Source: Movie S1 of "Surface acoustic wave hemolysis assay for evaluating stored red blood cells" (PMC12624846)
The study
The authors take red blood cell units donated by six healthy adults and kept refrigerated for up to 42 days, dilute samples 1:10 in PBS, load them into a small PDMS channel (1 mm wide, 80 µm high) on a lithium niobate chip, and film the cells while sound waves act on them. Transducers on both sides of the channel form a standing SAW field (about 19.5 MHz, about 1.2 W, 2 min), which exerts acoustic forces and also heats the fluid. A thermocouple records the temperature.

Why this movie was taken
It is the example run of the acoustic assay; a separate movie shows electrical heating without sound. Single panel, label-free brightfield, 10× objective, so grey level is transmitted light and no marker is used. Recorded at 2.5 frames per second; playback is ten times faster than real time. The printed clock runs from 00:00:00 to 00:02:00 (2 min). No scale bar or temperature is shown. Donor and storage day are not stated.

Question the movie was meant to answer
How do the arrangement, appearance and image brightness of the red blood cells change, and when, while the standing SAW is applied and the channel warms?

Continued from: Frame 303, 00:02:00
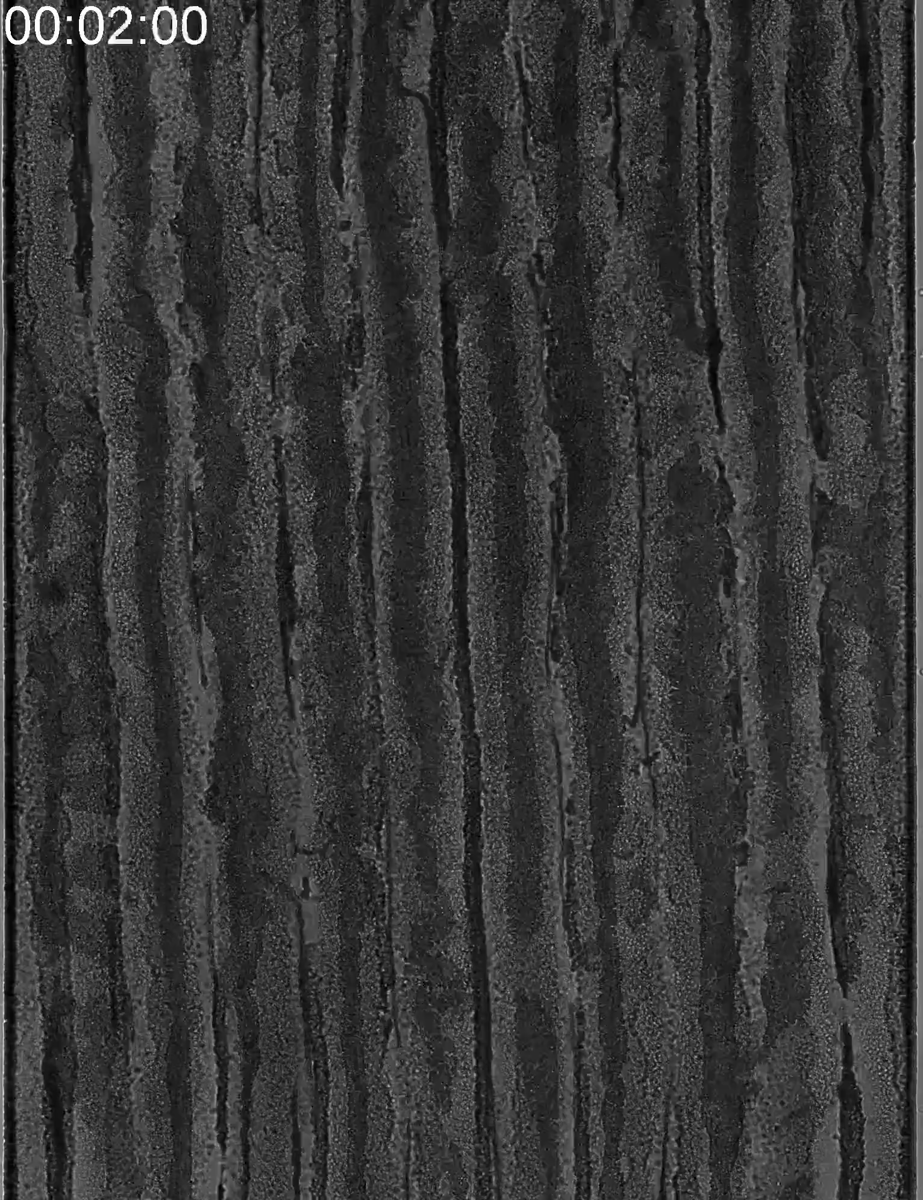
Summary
Red cells are haemoglobin-filled bags whose membrane is supported by a spectrin–actin skeleton. Here sound positions them while warming probably damages them. They stay dispersed until clock 12 s, then crowd within about a second into bands along the channel, probably at pressure nodes. From about 22 to 43 s, axial forces, cell–cell attraction or streaming gather the bands into clumps and rungs about 82 µm apart, which largely hold until about 63 s. At 38–40 s, isolated cells change from elongated or pale-centred profiles to compact, nearly circular bodies, probably rounding as their skeleton weakens. From 66 s the clumps spread along the channel while lateral trapping persists. From about 79–82 s the saline darkens and single cells begin to fade; most of the population follows by about 95 s, consistent with lysis and haemoglobin release, and few intact-looking cells remain by 109 s. Lysed material then sorts into fine-grained bands and dark threads. The threads bend and fuse until 120 s, suggesting sticky membrane and denatured protein.

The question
The movie answers arrangement and timing clearly, but appearance and brightness only partly. Dispersed cells (0 s) form bands (26 s), then clumps (58 s). Isolated cells round at 38–40 s, clumping loosens from 66 s, and cells fade from about 82 s, leaving streaks and threads (103, 120 s). Lanes first brighten because cells leave them. The field darkens at about 66–70 s as cells spread back, brightens again until about 85 s as gaps open within the rafts, then darkens during probable lysis, when lanes lose about a quarter of their brightness by 96 s. Brightness therefore mixes coverage, haemoglobin location, scattering and focus, especially after the optical change at 112 s. The companion run heated electrically without sound shows no bands, but its cells also fade as the fluid darkens, so patterning needs sound whereas lysis and darkening do not. Without temperature on screen, neither movie assigns a transition temperature, and a smaller effect of acoustic stress on timing remains possible.

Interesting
First, neighbouring cells fade at different times: isolated cells reach half contrast over roughly 83–94 s, while the lower end of the view lags the upper by only about two seconds. The spread could reflect cell age or storage damage, and the lag a thermal gradient. I am fairly sure of the spread, unsure of its cause. Density-fractionated cells with local thermometry would test it.

Second, isolated cells round in about two seconds, just as clumping along the channel is quickest and about half the isolated lane cells join clumps. Rounding may free them from the floor and change how they scatter sound, or warming could drive both changes separately. I am fairly confident of the rounding, less so of the link. Fixed red cells and matched beads run through the same heating, with high-magnification imaging, would separate these.

Third, lysis products form two populations: fine-grained bands and cohesive dark threads. Ghosts may have separated from aggregates of membrane and denatured haemoglobin. I am confident of the sorting, moderately confident of stickiness, and unsure of composition. Membrane dye, band 3 or spectrin labelling, haemoglobin absorption imaging and focal stacks would identify both.

